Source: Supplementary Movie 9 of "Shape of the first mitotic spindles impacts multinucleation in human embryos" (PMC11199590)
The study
The authors stain living, donated human two-pronuclear zygotes with chemical dyes, without microinjection of DNA or mRNA, and use confocal microscopy to follow chromosomes, spindles and nuclei through the first cleavage divisions.

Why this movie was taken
It follows the second mitosis in a human embryo that has multiple nuclei at the 2-cell stage. DNA is stained with SPY505-DNA and microtubules with SPY650-Tubulin; the colours are not stated, but in the frames DNA appears to be green and tubulin magenta. Sperm (bright green spots with magenta tails) are also stained. The paper says that cytoplasmic granules in all embryos are labelled by both dyes; they are not chromosomes or spindles. It is a single merged panel of a 3D rendering made in Imaris; the view is magnified and turned between the first and last frames. Stacks (80 optical sections, 1.25 µm) were taken every 10–20 min; no clock or scale bar is visible in the two frames checked.

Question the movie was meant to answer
How do the DNA and microtubules of a cell with several nuclei behave during the second mitosis, and what nuclei are present afterwards?

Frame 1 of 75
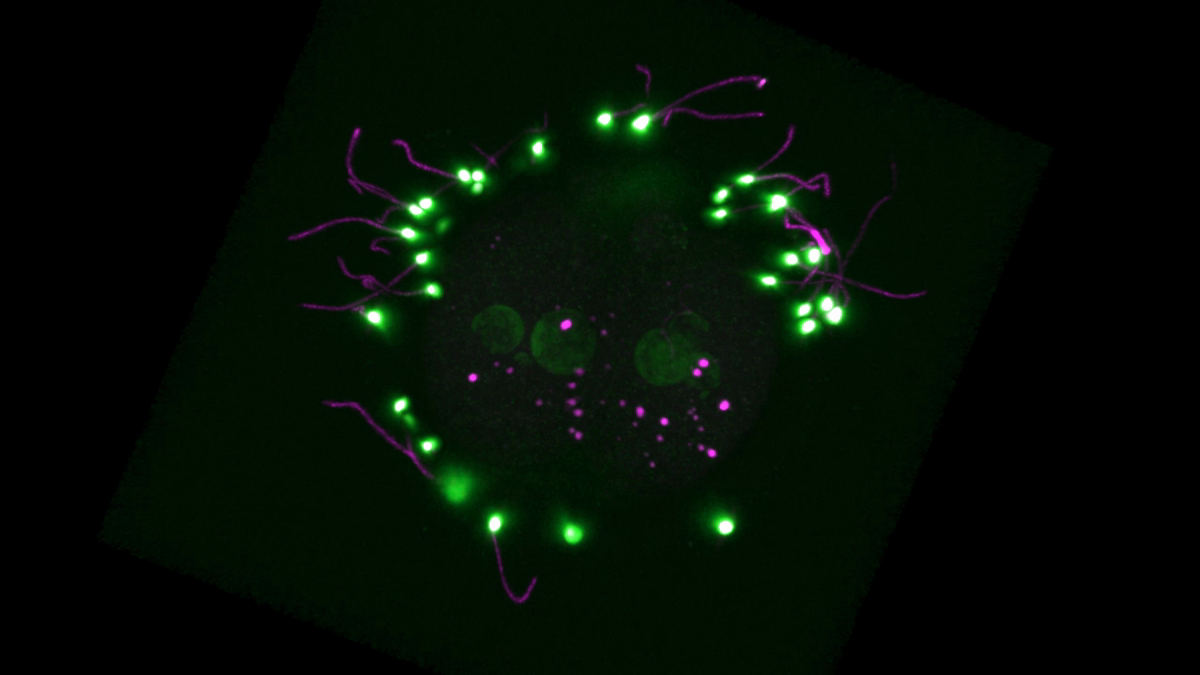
This is a human embryo between its first and second cleavages, and its chromatin is divided among more nuclei than it should be. Normally each of the two blastomeres holds one nucleus. It replicates its DNA, the envelope breaks down, and a microtubule spindle separates the sister chromatids before one nucleus re-forms in each daughter. Here the faint tubulin haze of the cytoplasm outlines two rounded blastomeres, each with its own group of nuclei, and two small bodies in the cleft between them are probably the polar bodies. One group has two large nuclei with a much smaller DNA body between them, probably a micronucleus; the other has a large nucleus with fainter, partly overlapping ones beside it. Such extra nuclei probably formed when chromosomes failed to gather together at the end of the first mitosis. The movie tests whether their separate chromosome sets can join on one spindle, or will be scattered again.

For now the blastomeres are in interphase: the nuclei are round and smooth-edged with dim, dispersed chromatin, and the tubulin dye shows no spindle. The compact cytoplasmic spots are most likely dye-labelled granules. Sperm ring the embryo, probably held at the zona pellucida; their tightly packed DNA far outshines the embryo's nuclei, and stable axonemal microtubules mark their tails.

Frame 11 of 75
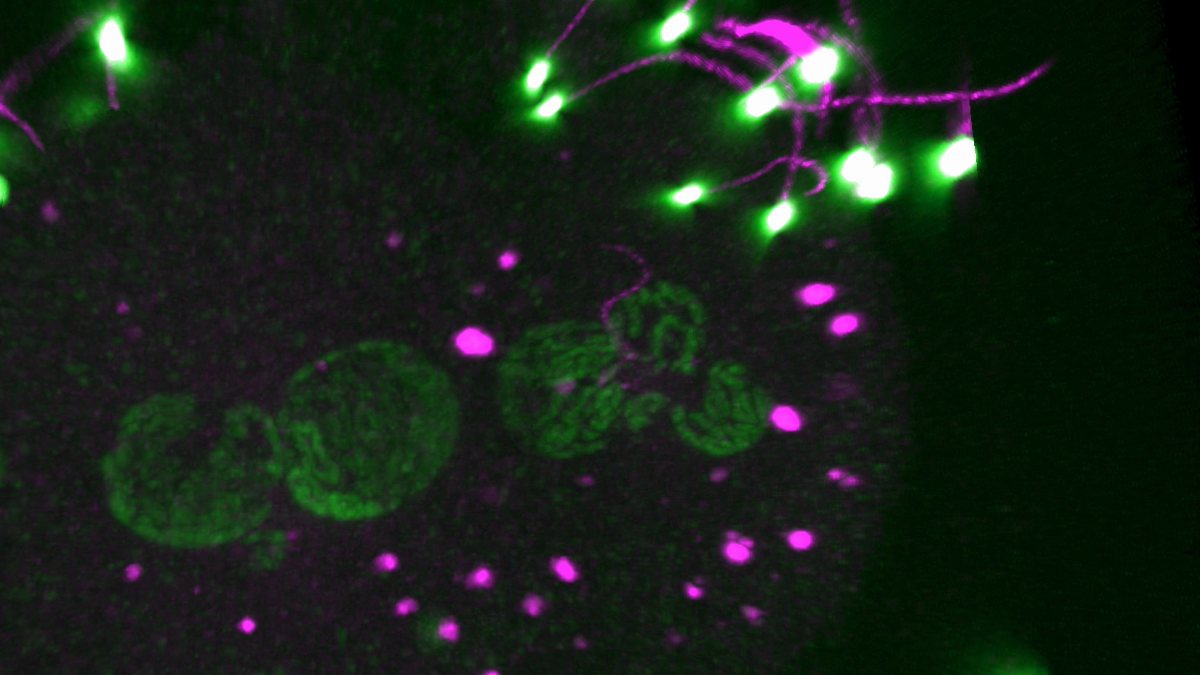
Both groups of nuclei are still interphase-like or at most entering prophase: each remains a separate body, and no spindle has formed. The turned, enlarged view makes the nuclear count clearer. One group has two large nuclei and the small DNA body; the other has three sizeable nuclei and at least one small one. Several are notched rather than simply round, as the first note had them, perhaps where neighbours or cytoplasm press in. Their DNA looks threadlike, more coarsely in the second group, which may mean chromosomes are starting to condense there first. The closer view could also simply be revealing existing texture, so I would not time prophase from it.

A thin, wavy tubulin filament runs among the nuclei of the second group, with no bright sperm head attached. It is probably the fertilizing sperm's tail, whose stable axoneme can persist after the sperm DNA decondenses. A microtubule bundle, or a tail lying over the cell, is also possible.

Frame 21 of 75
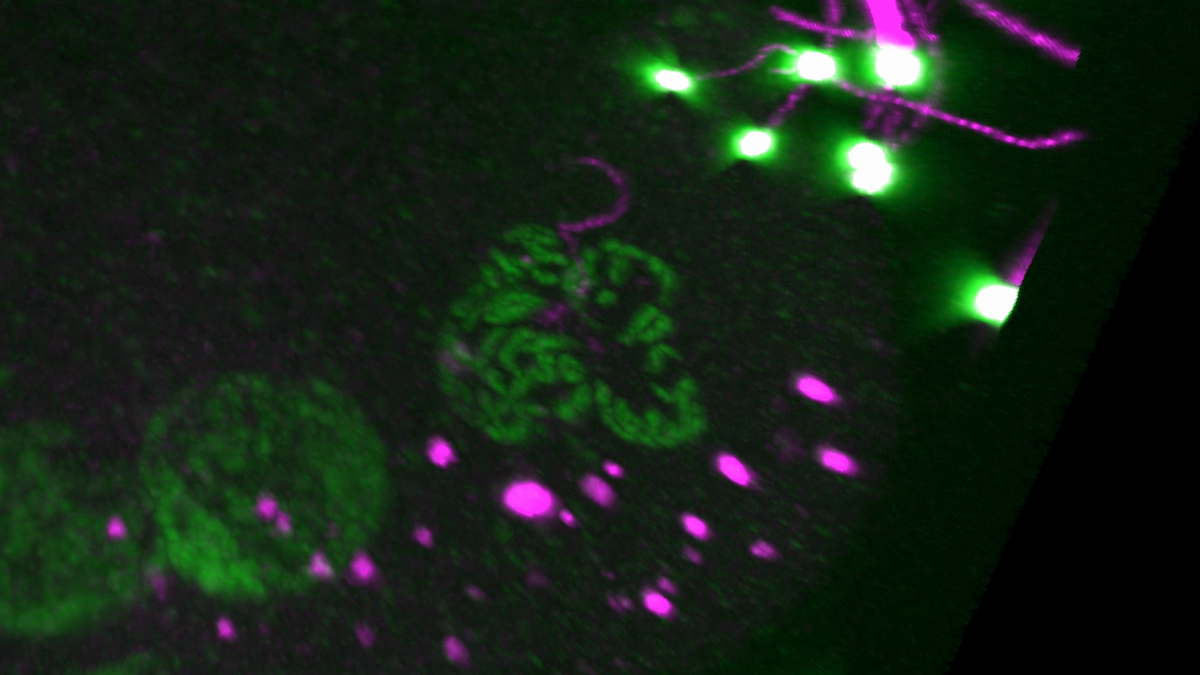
The second blastomere is now in prophase while its sister lags. Its chromatin has condensed from fine threads into thicker, separate strands with dark gaps between them, many curving along the nuclear rims as if chromosomes still lie against the envelope. The other blastomere's nuclei stayed diffuse through the same turn and enlargement, so magnification alone is an unlikely cause, which settles the doubt in my last note. All the large nuclei of the second group are condensing together, as expected if they share one cytoplasm and its rising CDK1 activity. They look more tightly clustered, but the changing angle could overlap them.

There is no spindle yet. The tubulin filament stayed with these nuclei as granules shifted past them, which favours a sperm tail inside the cell over one lying above it. Faint tubulin patches near its base could be centrosomal microtubules, since human sperm deliver the centrioles, but granules are also possible.

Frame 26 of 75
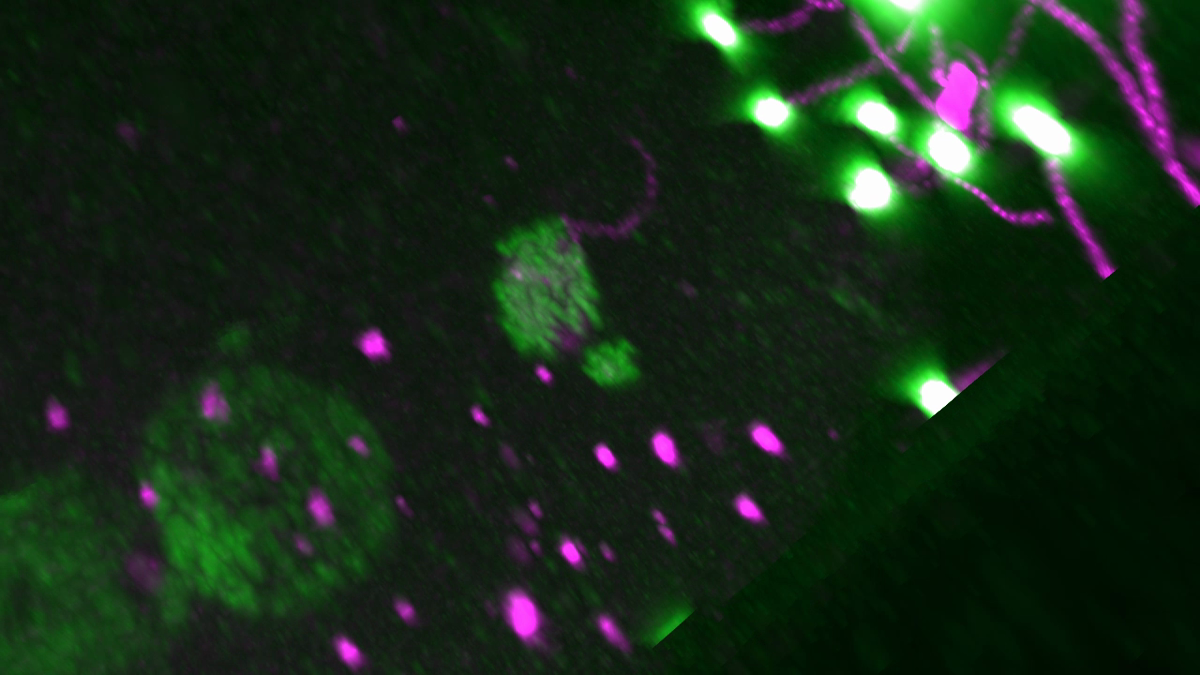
The second blastomere has entered prometaphase: its nuclear envelopes have evidently broken down, and the chromosomes of neighbouring nuclei are being drawn together. The nuclear outlines vanished between two successive stacks, leaving most of the chromatin as one dense mass of short rods, which then tightened further. Tubulin signal appeared within this mass as it formed, probably the start of a spindle, though no poles or fibres are resolved. This makes centrosomal microtubules a better reading than granules for the faint patches I noted earlier. Dynein-driven inward transport could explain such rapid gathering, but neither motor nor attachments are visible.

One small cluster was left outside, where the right-hand nucleus had been. It carries about a fifth of the cell's mitotic DNA signal, roughly what that nucleus held just before breakdown, so it is probably that nucleus's whole chromosome set, condensed in place and not yet captured by the forming spindle. Its gap to the main mass has narrowed, although the turning view may contribute. The sister blastomere's nuclei remain round and diffuse, so the cells are clearly out of step. The presumed sperm tail still touches the main mass.

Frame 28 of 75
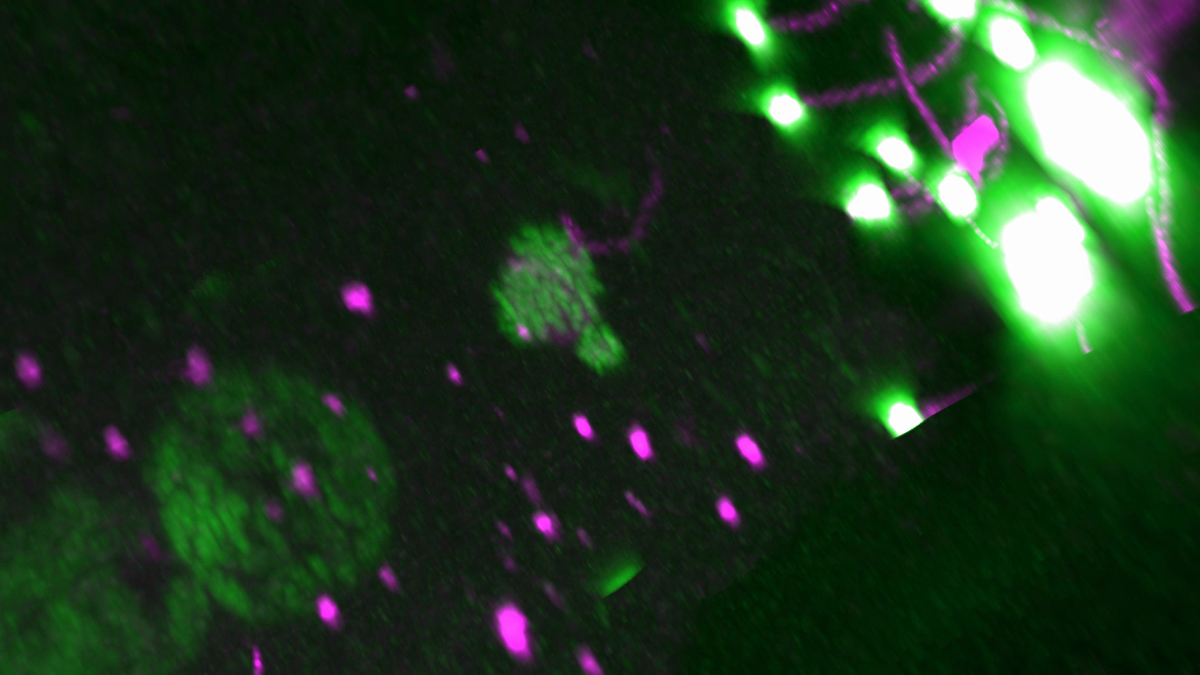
The second blastomere is still in prometaphase, and its outlying chromosomes are joining the rest. The small cluster kept a narrow gap until the last step, then moved up against the main mass and now forms a lobe on it. The main mass has hardly shifted and the sister nucleus has kept its size, so a change of scale does not explain the approach, although the turning view could add some overlap. Capture by spindle microtubules followed by poleward or plate-ward transport is the likely cause. Faint tubulin streaks now run between the chromosome rods, which strengthens the case for a spindle forming inside the mass, but I cannot place its poles. The chromosomes have not lined up as a plate, so contact does not yet mean correct attachment.

The sister blastomere's nuclei remain intact. The nearer one shows somewhat clearer strands along one side, possibly early condensation, but a different viewing angle could produce that. The presumed sperm tail still meets the chromosome mass at the same end, so it may be linked to a centrosome there.

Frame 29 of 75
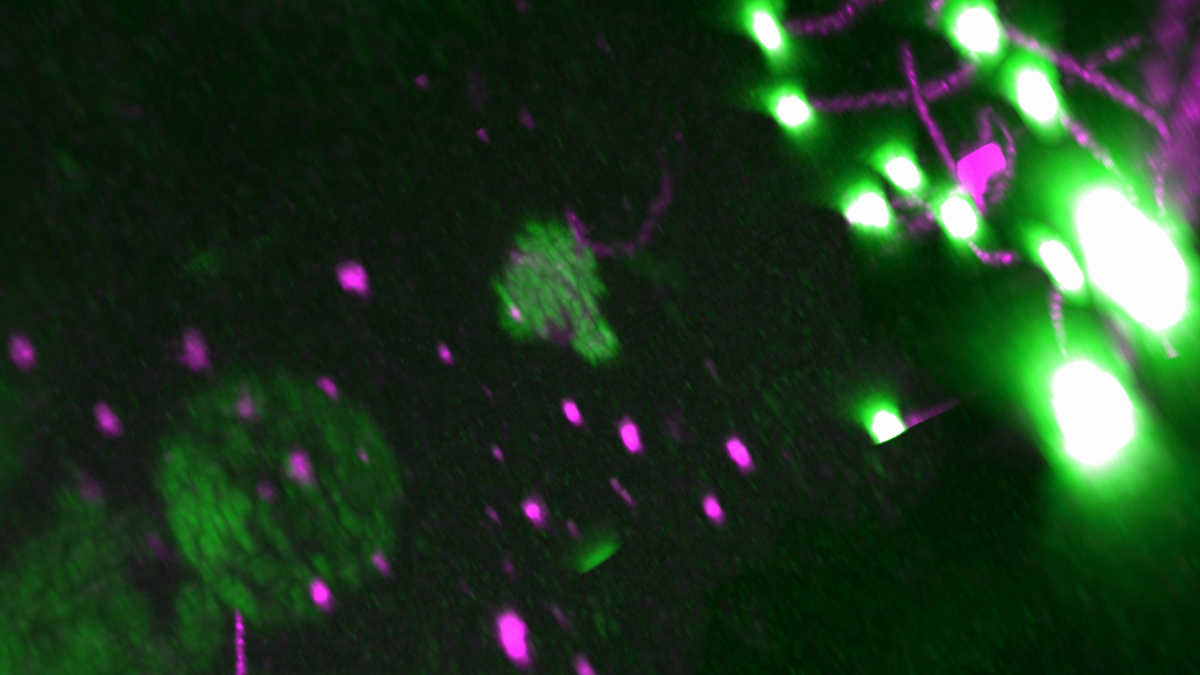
The second blastomere shows no real progress in this step. Its granules shift together as a rigid, turning body would, so this is most likely the same stack seen from another angle. The neck that set the small cluster off as a lobe looks filled in, with rods running on from the flank of the main mass, but that comes from overlap rather than from chromosomes being drawn further in. The new angle is still useful: cluster and main mass touch from this side too, so their contact is probably genuine. Chromosomes from the separate nuclei may therefore be coming under one microtubule array, which is what they need to be segregated together.

The cell is still in prometaphase: the mass is irregular and no plate has formed. Faint tubulin lies in the notch beside the former lobe, roughly opposite the end where the presumed sperm tail meets the chromosomes. These could be the two pole regions, but that is a guess without visible fibres.

The sister blastomere's nuclei are unchanged, with the same strands along one side of the nearer one.

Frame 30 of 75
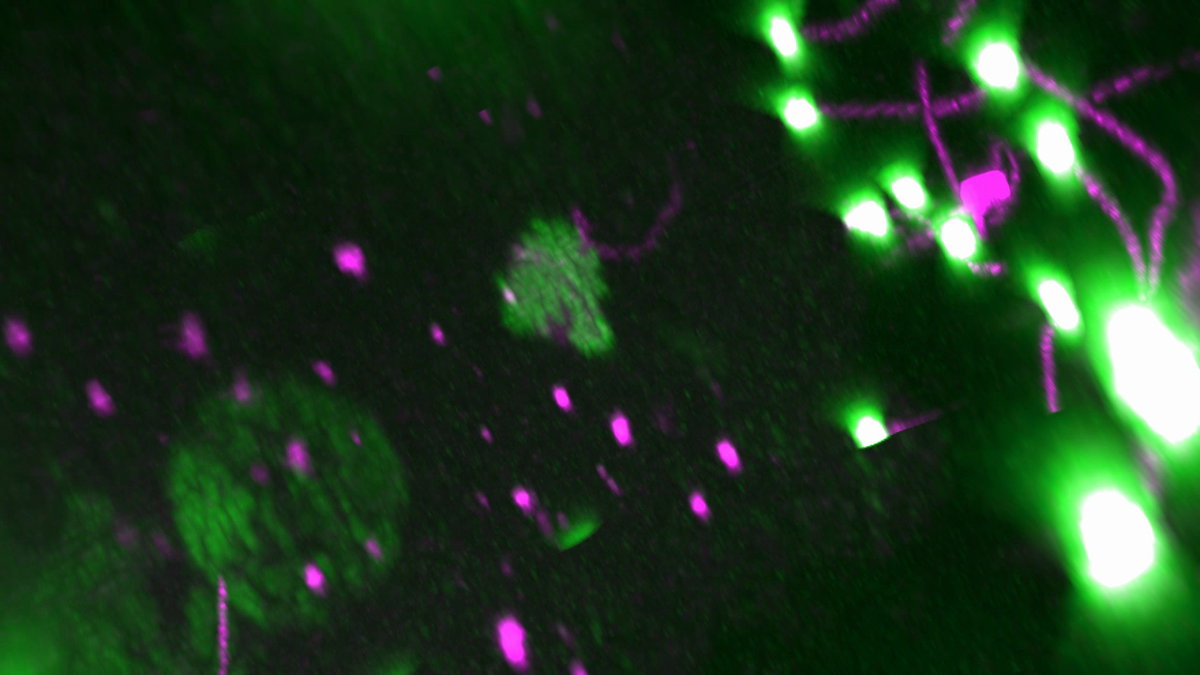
The second blastomere shows no clear progress and remains in prometaphase. Its chromosomes still form one irregular mass with the same pattern of rods, and the former lobe stays joined to it. Tubulin persists in the notch beside that lobe, and the presumed sperm tail still meets the opposite end, so the possible pole regions are no better defined and no plate or spindle fibres have appeared.

The mass looks slightly more compact, but the cytoplasmic granules kept the same arrangement while everything shifted with the turning view. Cytoplasm usually rearranges more than that over the 10–20 min between stacks, so this is most likely still the same stack seen from a new angle.

The sister blastomere's nearer nucleus is still round and intact, with the same strands along one side, so the two cells remain out of step.

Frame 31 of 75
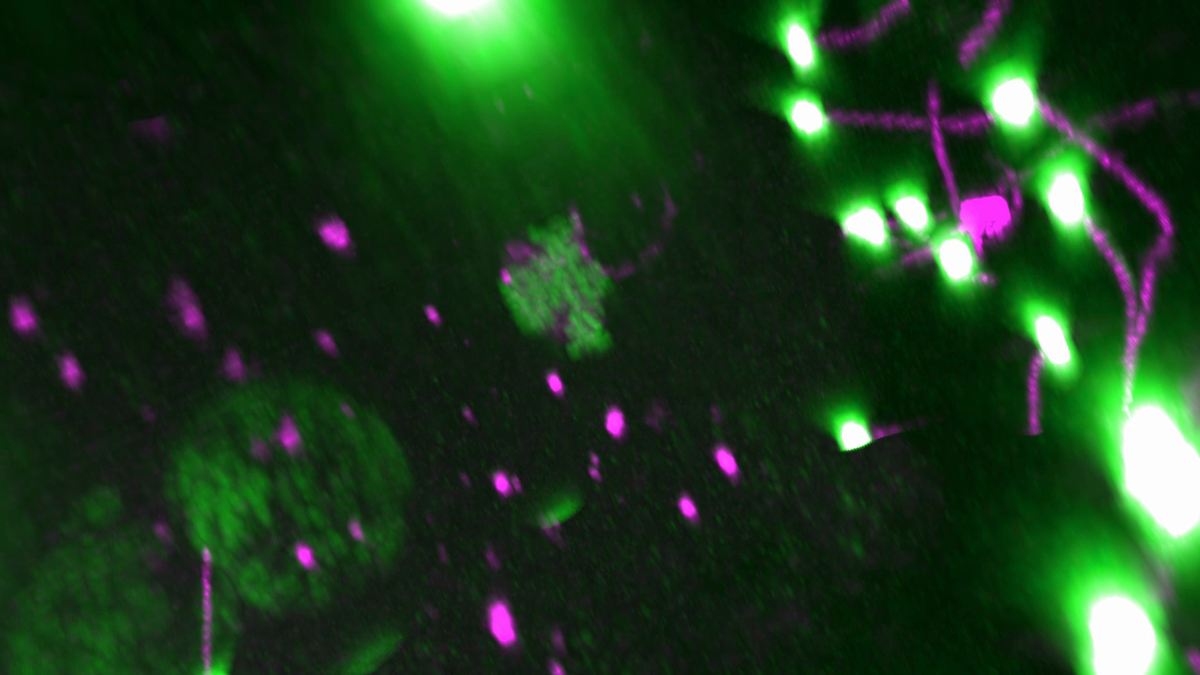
The second blastomere is still in prometaphase, with its chromosomes held in one compact, ragged mass and no metaphase plate. The rods look shorter and more knobbly and the outline more uneven. Granules also shifted against one another at this step, so this is probably a newer stack, and part of the change may be real, as when microtubules pull chromosomes into different orientations. The turning view contributes too.

Tubulin is now clearer on the flank of the mass facing away from the presumed sperm tail, besides the patch in the notch by the former lobe. A short tubulin strand stands where the tail meets the chromosomes, but it runs straight into the tail, so it is probably the tail's base rather than a separate organizing site. The small bright spot at the edge looks like the granules, and one lay clear of the mass near here before. The flank and notch patches could be parts of one immature spindle; without fibres I would not name poles.

The sister blastomere's nearer nucleus remains round and intact, with its coarser chromatin still along one side, so it has not caught up.

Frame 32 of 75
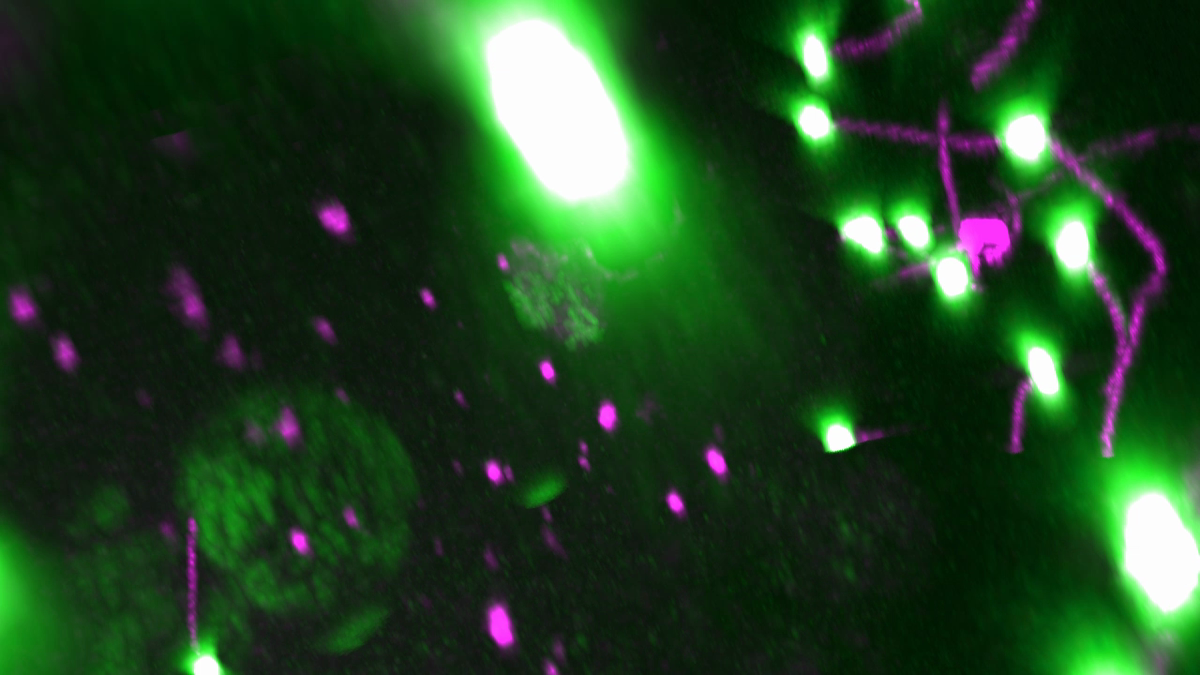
The second blastomere shows no clear step forward and is still in prometaphase. Its chromosomes remain in one ragged mass of short rods, with no plate and no sisters moving apart. The rods look fainter and split into two groups on either side of the tubulin-filled notch, but this is not evidence of decondensation or anaphase: the notch was already there, and glare from a sperm turning into view washes out the adjoining chromatin.

This time the granules kept nearly the same arrangement, so most of the change is probably viewing angle. That angle does help with the tubulin. The small bright spot now stands just off the mass, as a granule would rather than a spindle pole. The flank and notch patches stay with the chromosomes, as expected of microtubules in a forming spindle, though neither is focused into a pole.

The sister blastomere's nearer nucleus is still round and intact.

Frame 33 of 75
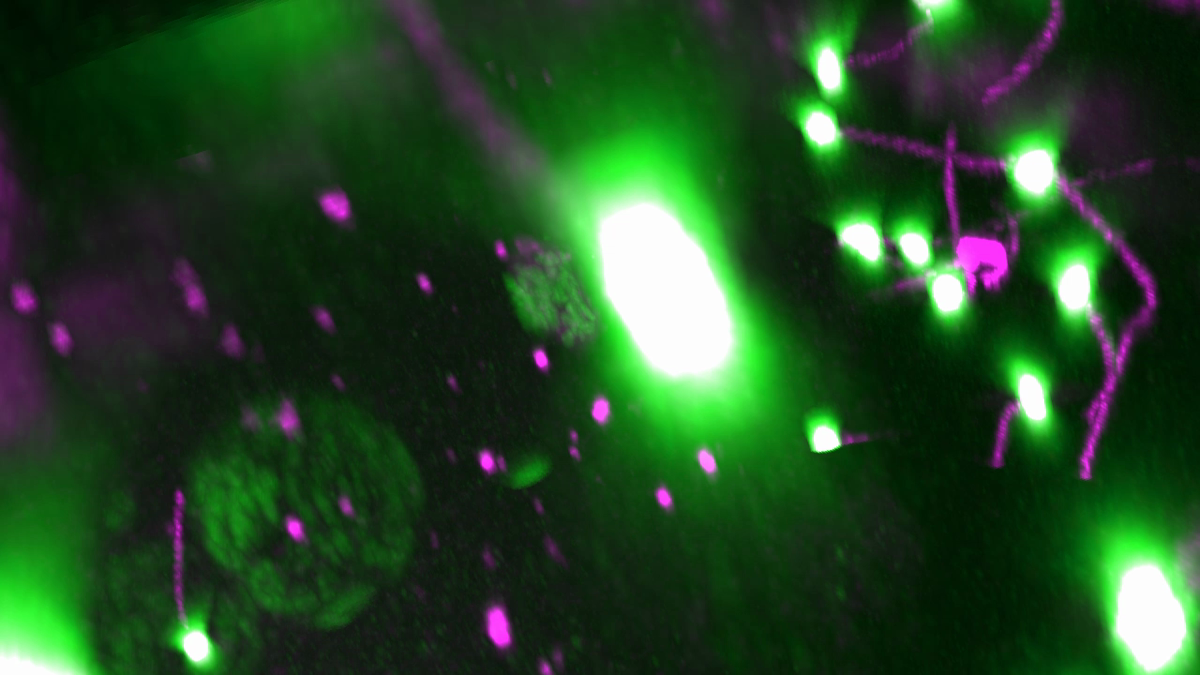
The second blastomere is still in prometaphase, and nothing here shows its chromosomes advancing. With less glare over them, the rods again run across the middle of the mass, so the two groups in my last note were not a real separation. The granules hold nearly the same arrangement once more, so this is probably the same stack, or one close to it, seen from a new angle.

Tubulin now forms a clearer cap on the flank beside the small granule, in a patch with little chromatin, and persists in the notch roughly across the mass from it. A chromosome-poor, microtubule-rich cap is what a spindle pole region would look like, so flank and notch are now a plausible pair of poles, though no fibres join them and no plate lies between. The foreground sperm hides where the presumed sperm tail met the chromosomes, so that site cannot be checked.

The sister blastomere's nearer nucleus remains round and intact, its chromatin still coarser along one side.

